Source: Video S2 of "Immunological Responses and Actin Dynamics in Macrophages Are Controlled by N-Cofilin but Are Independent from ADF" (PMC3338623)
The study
The authors delete the actin filament-depolymerizing proteins n-cofilin or ADF in mouse bone marrow-derived macrophages and dendritic cells, and test what each protein does in cell shape, movement and immune functions.

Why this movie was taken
It is the control recording for the cell movement assay. The cells are primary bone marrow-derived macrophages; controls in this study generally carry normal n-cofilin genes plus the Mx1-cre transgene, and control mice received poly(I-C), as the mutants did. Cells were seeded on tissue culture-treated plastic slides 24 h before filming, with no chemoattractant gradient described. Single panel, greyscale transmitted light, no fluorescent marker. Filmed at 37°C and 5% CO2; the text states 8 h at 4 frames/min, but the file has only about 79 distinct frames, so the real interval between them is uncertain. No clock is printed; the scale bar at lower right has no stated length. The grey strip and black area outside the image are not part of the specimen.

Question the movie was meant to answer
How do individual control macrophages behave over time, in shape, cell edge and position?

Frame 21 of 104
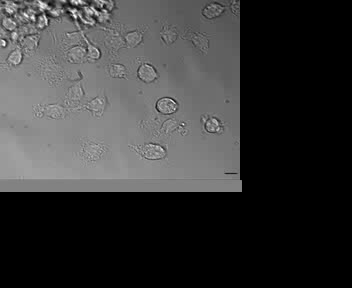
These primary macrophages crawl by continually rebuilding their actin cytoskeleton. In motile cells generally, Arp2/3-driven filament growth pushes out thin lamellipodia and ruffles, adhesions grip the substrate, and myosin II helps pull in the rear. Cofilin and ADF sever and disassemble old filaments, returning actin monomers for new growth and clearing networks so that edges can retract. These controls should retain both proteins, so the recording sets the normal baseline for shape, edge activity and displacement. With no gradient described, any migration would be undirected.

After a day on plastic, the population is attached but varied in shape. Some macrophages are spread so thin that little but their granular cytoplasm stands out, while others are compact, with the strong outlines expected of thicker cells in transmitted light. Several are polarized: one low in the field has a rounded body and a tapering, ragged extension on one side. Near the dense cell cluster, a rounded cell body carries a long, thin process reaching back to the cluster, probably a retraction tail not yet released, though an extending protrusion is possible. Neighbours touch or overlap but remain individual cells rather than a sheet. One frame cannot show which edges are advancing; later frames must.

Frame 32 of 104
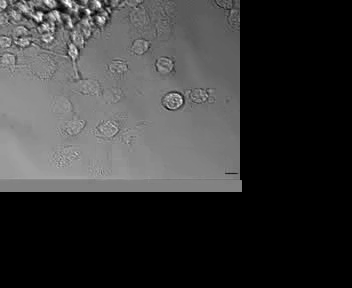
Macrophages here cycle between stretching out and gathering themselves in, which turns edge remodelling into displacement. The polarized cell low in the field lengthens into a spindle drawn out at both ends, then gives way, quite abruptly, to a compact cell near the former tip of the ragged extension. If it is the same cell, as seems likely, that extension led, and the body followed once the opposite end let go. Slow stretching followed by quick shortening fits contraction against adhesions that suddenly release, probably with cofilin/ADF helping dismantle the old network.

At the cluster, cell bodies come to lie at its margin, with processes pulled taut toward both neighbours and plastic. This weakens my retraction-tail reading, although crossing cells prevent certain tracking. Rounded cells also push the cluster's border outward.

Motility is uneven: the strongly outlined round cell barely moves, while a blebby neighbour travels over a cell diameter to reach its side.

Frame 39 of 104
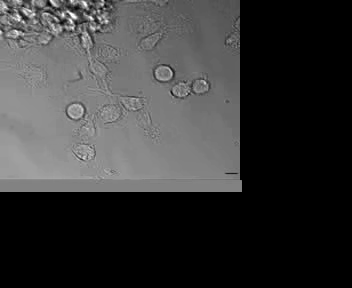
Macrophages here are dividing as well as crawling. The strongly outlined round cell resolves within about one frame into two smaller cells pressed together, best explained by cytokinesis. So its earlier immobility probably reflected mitotic rounding rather than poor motility. Its daughters cannot both be followed reliably beside the neighbouring cell. A thinly spread cell below the cluster gathers into a smooth sphere and stays round, and the cell nearest the dividing site rounds up by the end. Both are probably entering mitosis, though detachment is possible and no furrow is visible. Rounding requires loosened adhesions and a stiff actomyosin cortex; in other cells, loss of cofilin disturbs cytokinesis.

At the cluster, the stretched cell draws its body back, then a process again reaches outward, and spread cells align with it into a loose chain. A kinked dark mark keeps its place and shape as cells come and go, as it has since the first frame, so these cells did not leave it behind; the same mark in the companion mutant recording points to dirt in the optical path.

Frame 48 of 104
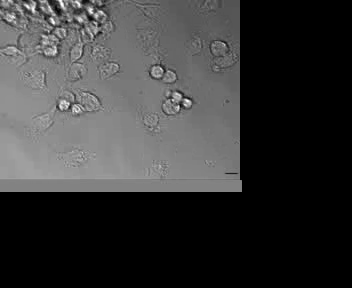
Division adds cells while crawling disperses them. Both smooth spheres prove to have been mitotic, which settles the earlier doubt about detachment. The one below the cluster becomes two small, adjoining daughters first. The other stays round longer, elongates, then splits, a sequence that fits anaphase stretching followed by cytokinesis. RhoA-driven actomyosin rings make this cut in animal cells, and cofilin probably helps turn over the ring's actin here. The daughters remain compact and bright, so they have not yet respread, although spread neighbours crawl up against the first pair.

In the pair beside the second division, three bodies appear where two were visible: the brighter, rounder cell gives way within one frame to two small refractile bodies, much like the newborn pair below the cluster. That cell is most likely the old blebby neighbour rather than a daughter, so another division is plausible. No smooth sphere or furrow was seen, however, and one daughter of the earlier division was already unaccounted for, so an overlapped cell coming back into view remains possible.

The chain breaks up: one cell draws out a long process, then loses it within about one frame and becomes compact, consistent with adhesion release and contraction.

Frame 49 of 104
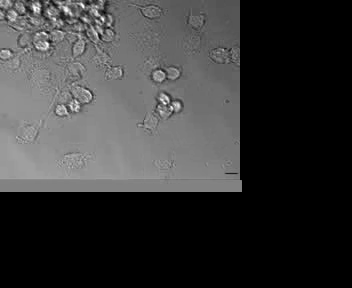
Crawling continues while the newborn cells lag behind. The clearest mover is the macrophage below the daughters under the cluster: its granular body shifts away from them, leaving a long, straight process pointing back past them. This is most easily read as a retraction tail, with the body pulled forward by actomyosin while rear adhesions still hold. Cofilin/ADF probably help dismantle actin in such tails, but nothing here shows that directly. Both daughters stay compact and bright, so full respreading takes longer than this interval.

Edges change elsewhere too. A spread cell beside the three-body group becomes angular, with a short process, and a cell at the left edge gathers into a compact body. At the cluster's margin, a bright clump resolves into two apposed round bodies, possibly another division, though a focus change could contribute.

The field changes no more at this step than at those just before it, so each frame probably spans minutes, and the "abrupt" releases I described earlier are known only to be faster than one frame.

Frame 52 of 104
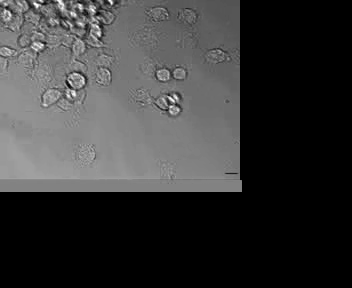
The cells are trading long processes for compact bodies while newborn daughters begin to reattach. Of the pair below the cluster, one daughter flattens into a paler, thinner cell while its sister stays bright, so siblings respread at different times, probably as each rebuilds adhesions and lamellipodia. The daughters of the second division move apart but remain round. The large macrophage touching the first pair draws in to a strongly outlined sphere, probably entering mitosis, though no furrow shows.

The macrophage with the long process shortens it, then disappears from its place as an oval cell appears beside the daughters. If they are the same cell, it moved back along the process, so my retraction-tail reading is doubtful: the process may have been an anchored tether pulled short by myosin. Near the cluster, two other cells also lose processes and round their outlines, consistent with adhesion release plus actin disassembly, where cofilin/ADF would be expected to act. The cell beside the three-body group instead spreads thin and shifts.

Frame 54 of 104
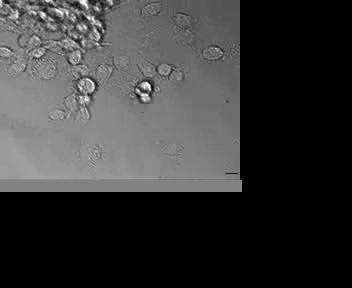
Macrophages keep leaving the cluster by the pull-and-release crawling described earlier, now more clearly in one cell. A thin body beyond the cluster's margin is first joined to it by a long, narrow process. Then a spread cell lies slightly farther out with no visible link, and only a short spike remains at the margin. If this is one cell, the process was a retraction tail whose grip failed, probably through myosin pulling and actin disassembly aided by cofilin/ADF.

The three-body group first spreads, then gathers into a tight, highly refractile clump displaced by more than a cell diameter toward the cluster. Contraction of adhering cells fits; small round bodies beside it could be blebs or fragments, so injury or engulfment cannot be excluded.

The second division's daughters come back into contact rather than continuing apart, and one grows paler, suggesting that it is starting to respread. The strongly outlined sphere shifts slightly but shows no furrow, so mitosis remains unconfirmed. Below the cluster, a thin macrophage broadens with a sharp front, then becomes rounder.

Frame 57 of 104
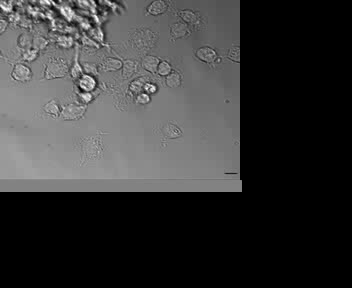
A macrophage under the cluster now shows the pull phase of crawling directly. It starts as a compact round cell, becomes a spindle, then carries its body to the strongly outlined sphere while a narrow neck still holds the cluster. The front advances faster than rear adhesions release, and myosin tension probably draws the rear into that neck. The lone cell low in the field travels nearly a cell diameter, its body compact with a short remnant trailing behind.

A fine thread runs from the cluster's marginal spike to the spread cell outside it, so my claim that its tail had let go was premature: the link was probably too thin to see, although a new process is possible.

The refractile clump loosens: a ruffled veil appears around it, then a flattened granular cell beside two bright bodies. Respreading argues against death of the whole group, but engulfment remains possible. The sphere stays round without a furrow, so mitosis is still unproven.

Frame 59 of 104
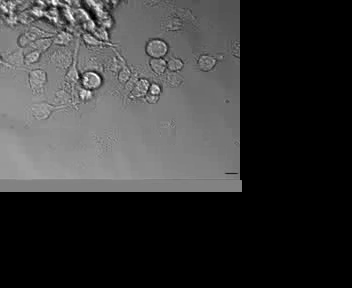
A macrophage below the tethered cell now forms a retraction tail in plain view. Its oval body stretches into a spindle, then moves nearly a cell diameter away, while a narrow process still ends close to its starting place. The body thus advances before rear adhesions release, probably under myosin tension. The macrophage held by its neck to the cluster does not detach; its body widens and fine processes extend ahead of it.

Outside the cluster, a thin, spread macrophage draws in to an angular body linked to its neighbour by a fine thread, then becomes a smooth sphere. This probably marks mitotic entry, the thread being a retraction fibre. The older sphere still lacks a furrow.

The marginal spike's thread becomes a stout process ending at a compact cell, so a continuous link is likelier, though the cell's identity is uncertain. Meanwhile, a compact macrophage left of the tethered cell flattens with a ragged fringe, and the refractile clump gathers again, showing that its respreading was temporary.

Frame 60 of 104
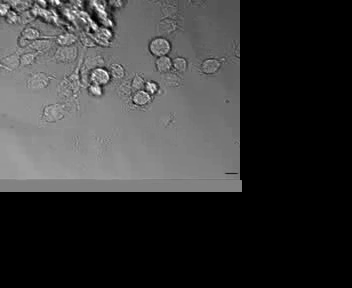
Stretched macrophages are shortening, and this revises one reading. The cell below the tethered macrophage loses its long process and becomes a ragged, rounded body, shifted toward the place where the process had ended. A retraction tail letting go would not carry the body that way, so the "tail" was more likely a still-anchored process that shortened under myosin tension, or the cell reversed direction. Cofilin/ADF may help dismantle its actin core.

The marginal process is also lost, leaving a blunt cluster edge. A round cell now beside the older sphere is probably its former end cell, released and contracted, though its identity is uncertain. By contrast, the neck of the tethered macrophage still holds while its body spreads thinner, with fine processes reaching outward.

The older sphere and its bright neighbour shift together by about half a cell diameter, suggesting mutual adhesion and weak substrate grip. Neither large sphere shows a furrow. The refractile clump loosens again into an angular cell and rounded bodies, favouring individual living cells, though engulfment remains possible.

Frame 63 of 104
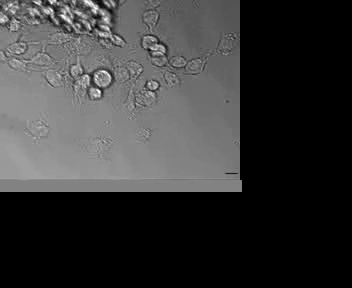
Division is confirmed in the younger sphere, outside the cluster. It stays smooth and round, then resolves within about one frame into two bright, tightly apposed bodies, best read as daughters just after cytokinesis. That supports my reading of its rounding as mitotic entry. The older sphere, under the cluster, still shows no furrow although it rounded earlier, so it is either slower in mitosis, perhaps held there, or rounded for another reason.

The lone macrophage below the cluster crawls front first: it spreads a thin fringe away from the cluster, then its body shifts nearly a cell diameter that way. This order fits actin-driven protrusion followed by contraction, with cofilin/ADF probably recycling the filaments.

The tethered macrophage instead gathers into a compact body while its neck holds, so contraction alone does not free it. At the cluster's corner, a thin protrusion gives way to a thicker, pointed cell body. In the refractile clump, the larger round cell flattens beside its smooth neighbour, further favouring separate living cells.

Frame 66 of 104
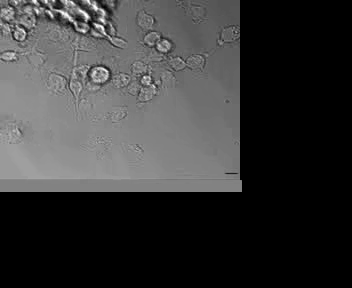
The tethered macrophage, or a neighbour it now overlaps, pushes on from the cluster rather than breaking free. A compact body becomes a spindle, then a teardrop with a pointed process ahead of it, while the stalk behind still reaches the cluster. Protrusion and traction are thus outpacing rear release. The cluster's corner cell does the same: its flattened body slides outward and draws a narrow neck behind it, so the margin is shedding cells by stretching them.

The bright cell against the older sphere, probably the late daughter of the first division, flattens into a pale, thin cell, so readhesion can lag far behind its sister's. The younger division's daughters keep only a narrow contact, and one is already paler. The older sphere looks slightly oval, but without a furrow anaphase remains a guess.

A lone macrophage crawls over a cell diameter across open plastic. In the former refractile clump, pale spread cells crowd around one small bright body, which keeps engulfment possible.

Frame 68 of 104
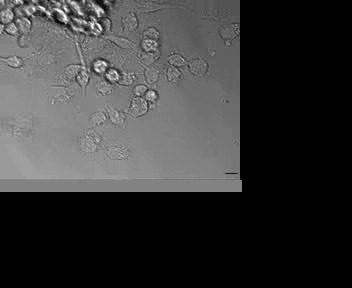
The older sphere finally divides. It first stretches into an oval, then resolves into two bright bodies in contact along that same axis. This order fits anaphase elongation followed by actomyosin-ring cytokinesis, so its long rounding was a slower mitosis rather than detachment or failure. Cofilin probably helps turn over cortical and ring actin here, though the movie cannot show that. Both daughters remain refractile and have not yet respread.

Beside them, the tethered macrophage loses its long leading process, gathers into a compact body slightly nearer the cluster, then shows a short process again. My statement that protrusion was outpacing rear release was therefore too strong: the front is unstable, while the stalk still holds and swings with the body.

The cluster's corner cell flattens into a thin spindle whose link to the margin is now faint, so it may be close to release. In the former clump, the small bright body stays distinct beside two rounded neighbours, which gives engulfment no further support.

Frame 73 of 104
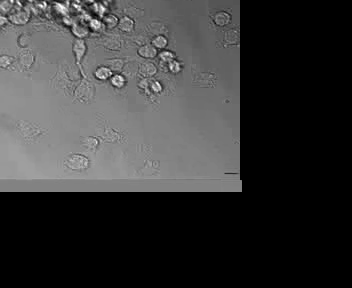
The tethered macrophage reverses. Its outward process first lengthens, then its body slides back along the stalk, becoming a spindle and finally a teardrop against the cluster, with a narrow process trailing outward to a spread cell. The stalk was therefore not simply a rear that would not release. It was an anchored arm that shortened and thickened into the body, probably under myosin tension, while the former front became the tail. My idea that the cluster was shedding this cell now looks wrong. Cofilin/ADF probably help dismantle actin as the ends switch roles.

The corner cell thins its link into a long strand, which is then lost. A pale, flat cell lies nearby, but release and withdrawal into the cluster both remain possible.

The older sphere's daughters stay bright and in contact, so respreading has not visibly begun. Farther out, two spread cells gather into a refractile pair; no single sphere precedes it, so contraction is likelier than division. Low in the field, a broad granular cell contracts to an oval and shifts away from the cluster.

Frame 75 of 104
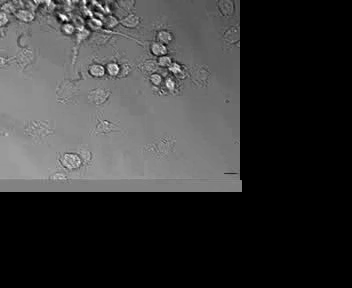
The tethered macrophage completes its retreat: its body merges with the cluster margin, and the trailing process breaks its visible link with the spread cell beyond. The process persists as a shorter, uneven strand. Myosin tension probably outlasted that distal grip, and cofilin/ADF may now help dismantle the strand's actin. The former partner rounds somewhat and moves away, then flattens again, so both cells separate.

From the cluster's corner, a faint line becomes a stout process reaching about two cell diameters toward the rounded group. My earlier report of a lost strand may therefore have been premature, since it could have been too thin to see, although a new protrusion is equally possible.

The older sphere's daughters swing around and shift together but remain bright, so respreading is still delayed. In the outlying group, cells gather into a chain of compact bodies, consistent with contraction and mutual contact; no furrow shows.

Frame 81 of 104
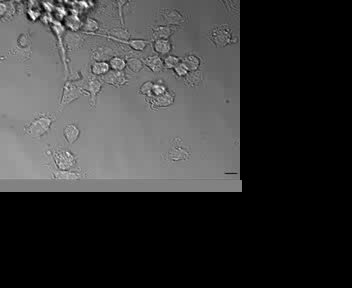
The cluster's edge draws back by about a cell diameter while its two outlying arms keep hold, so the arms are not simply being dismantled. Their bases shift with the cluster, but the older sphere's daughters do not, so the cluster itself is moving. The lower strand first lengthens as its far end reaches outward again by about a cell diameter; it then becomes somewhat shorter and straight, ending beside a flat cell that turns sharply triangular, as expected under tension. Its added length thus comes partly from renewed outgrowth, or from a thin end becoming visible, and not only from the cluster's pull. My suggestion that this strand was being taken apart now looks wrong.

The corner process develops a swelling near its far end that becomes a compact cell body, still tied to the cluster. A macrophage probably moved its body outward, leaving a tail, though a distal cell drawn into view remains possible.

One of the older sphere's daughters becomes angular and less refractile, then compact again, so its first attempt at respreading did not last. The outlying group loosens: a spread, ruffled macrophage separates with a bright body over or inside it, so overlap and engulfment both remain possible.

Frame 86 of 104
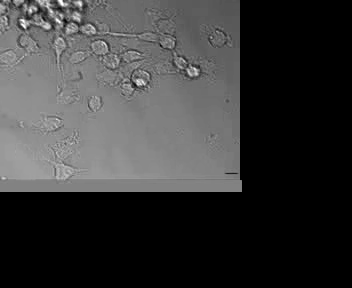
The strand joining the cluster to the flat cell behaves like one macrophage's anchored arm. A teardrop body emerges from the cluster margin at its base and shifts outward along it, so the earlier merging was probably overlap rather than a permanent return. The far end first meets a cell that rounds and comes closer, then lengthens again and thins to a ragged patch. A compact cell finishes nearby, detached, though crossing bodies leave its identity uncertain. Myosin tension probably moves this body against persistent grip, with cofilin/ADF recycling actin at the changing ends. The corner process also stays taut as its distal body reaches a rounded neighbour.

The older sphere's daughters lose their refractility in turn, one well before the other, so readhesion is now under way, though neighbours blur their identities.

In the outlying group, the bright body travels with a macrophage that contracts to a sphere and ends within its outline. This favours engulfment somewhat, but overlap remains possible.

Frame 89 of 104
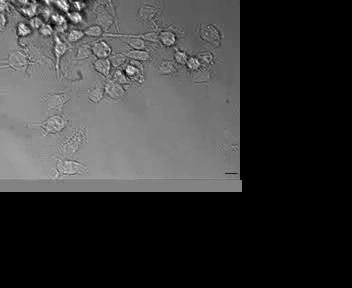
The macrophage strung between the cluster and the plastic swaps its anchored ends. Its teardrop body moves outward until a narrow stalk lies behind it and the long distal process disappears. It then edges back as a spindle, with a stalk at one end and a shorter new process at the other. Myosin tension probably pulls the body toward whichever grip holds, while cofilin/ADF recycle actin as each arm shortens or regrows. The ragged patch at the old distal end gathers into a ruffled body, then respreads farther away, so it was probably a separate cell, not this macrophage's thinned tip.

In the outlying group, the sphere flattens without dividing, and the bright body shifts to its edge. That weakens my lean toward engulfment, and its earlier rounding was probably contraction. Farther out, the bright pair becomes three compact bodies; a thin cell first visible beside it makes contraction likelier than division.

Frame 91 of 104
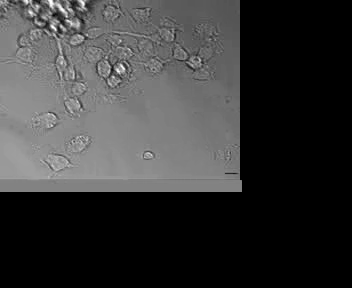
The tethered macrophage moves outward again, its body shifting further from the cluster at each step. The stalk behind it lengthens and narrows while the process ahead shortens, so its body is being drawn toward the distal grip, probably by myosin, with cofilin/ADF helping dismantle actin in the shrinking arm. A thin triangular cell then pulls in beside it.

Farther from the cluster, a ruffled, thin macrophage gathers into a smooth, refractile oval. The best later match is a paler, angular cell, suggesting transient contraction rather than mitosis, although crowding makes its identity uncertain. A small bright cell or body appears over open plastic and travels several cell diameters within one frame, far faster than its neighbours; it is probably floating, not crawling.

In the outlying group, a curved cell edge wraps the bright body before all three bodies compact together. Engulfment becomes plausible again, but overlap is not excluded.

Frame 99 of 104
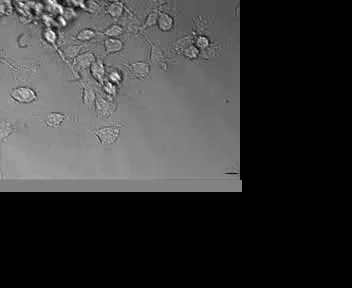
The tethered macrophage reverses once more and returns to the cluster. Its stalk shortens as the body rises along it, while a thin, beaded process lengthens behind toward the old distal site, still taut at the end. The body also becomes smaller and more refractile, as expected when actomyosin tension rounds it between two grips. Repeated shuttling, with cofilin/ADF probably recycling actin at each switch, now looks more typical of this cell than net migration.

A cell lined up below it rounds into a smooth sphere, then apparently respreads as a ragged, thin cell without dividing, so its rounding was contraction. The long corner process gives way to spindle-shaped bodies with short links, consistent with cells drawing themselves along it.

In the outlying group, the bright body comes to lie beside a similar-sized neighbour, so my renewed case for engulfment weakens; overlap is likelier. The small bright body over open plastic is gone by the next frame, supporting floating.

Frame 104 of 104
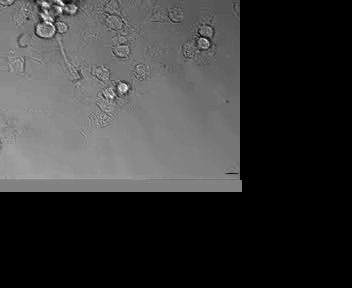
The tethered macrophage finishes its retreat into the cluster without freeing its arm. The beads smooth out, and the far end stays in place while the upper end swings with the cells above. Distal adhesions thus seem to outlast this pull, probably a myosin-driven one, although a fixed dark mark lies at the arm's tip, so its blunt, ragged foot may be partly that mark. Crowding now obscures which cell owns the arm.

Beside its base, a flat cell overlapping the tethered body thickens over a few frames into a large, smooth sphere. This is probably mitotic entry, though no furrow shows and earlier spheres have respread undivided. An oval macrophage crawls up against it and rounds. The lone lens-shaped cell near the left edge also becomes a sphere, then apparently flattens to an angular shape slightly closer to the cluster, again without visible division.

In the outlying group, the bright body and its neighbours line up as distinct cells, favouring overlap over engulfment. Blocky compression makes the apparent loss of thin cells and processes elsewhere unreliable.

Control macrophages therefore end as they began, repeatedly reshaping, with persistent grips often limiting net travel.

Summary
These macrophages move by pairing protrusion, grip and contraction. From other work, Arp2/3-driven actin growth advances the edge, myosin II pulls, and cofilin/ADF recycle old filaments; none of these molecules is visible here. Times are frame numbers because the interval is uncertain.

At frame 21, thin spread, polarized and compact cells surround a dense cluster. Through frames 32–66, cells lengthen, pull in their bodies and sometimes shift a cell diameter or more. Division adds cells at 33–34, 39–40, 45–46, 62–63 and 67–68, the last after prolonged rounding; another is possible at 44–45. Daughters respread late and often out of step.

From frame 57, a tethered macrophage moves outward, returns to the cluster by 73–75, then apparently shuttles again from 86 to 104. Other links lengthen, shorten or disappear. The cluster first bulges outward, then from about 77 to 96 its free edge draws back by one to two cell diameters. At 104, one arm still reaches its old site and some cells are round.

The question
The movie answers this partly. Individual control macrophages repeatedly switch between spread, spindle and compact shapes, and their fringes and processes form and disappear (32, 57–60, 73, 86–91). Some move more than a cell diameter (63–66), while others shuttle between grips with little lasting gain (73–104). Loss of a long process is therefore not always forward migration: the body may move back along it.

Crowding, division, cells entering or leaving view, compression and uncertain timing prevent reliable tracks, speeds or persistence. In the companion n-cofilin mutant recording, two isolated cells keep changing their edges but stay within about a third of a cell diameter. That contrast fits a need for n-cofilin in net movement, but two cells in an emptier field cannot establish it. In mouse skin, losing both ADF and cofilin 1 enlarges adhesions and slows protrusion (PMC4678118).

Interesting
1. A macrophage seems to reverse repeatedly along an anchored arm (57–104), perhaps because myosin pulls it toward whichever grip holds. I am moderately sure of the shuttling, less of continuous identity. Test with sparse membrane and paxillin labels, traction microscopy and mild myosin II inhibition.

2. Rounding has different outcomes. Two spheres divide four to six distinct frames after first appearing smooth (39–46, 59–63), whereas the older one takes about fifteen (51–68); others respread undivided (89, 99), and sisters reattach at different times (52, 66, 86). This could reflect variable mitotic duration, transient contraction and uneven adhesion recovery; in HeLa cells, partial loss of adhesion alone causes similar actomyosin-driven rounding (PMC10165398). I am confident about the clear divisions, less about undivided cells' identities. Test with histone and LifeAct reporters.

3. The cluster's edge draws back (77–96) while its arms still reach cells beyond and loose neighbours do not shift with it. The cluster may be tightening by contraction, or its cells may be crawling out of view; confidence is high for the withdrawal, low for the cause. Test with a wider field, nuclear tracking and myosin II inhibition. The kinked mark near the arm's end is not cell material: it never moves, and it recurs with a C-shaped mark in the mutant recording, so it is probably dirt in the optical path.

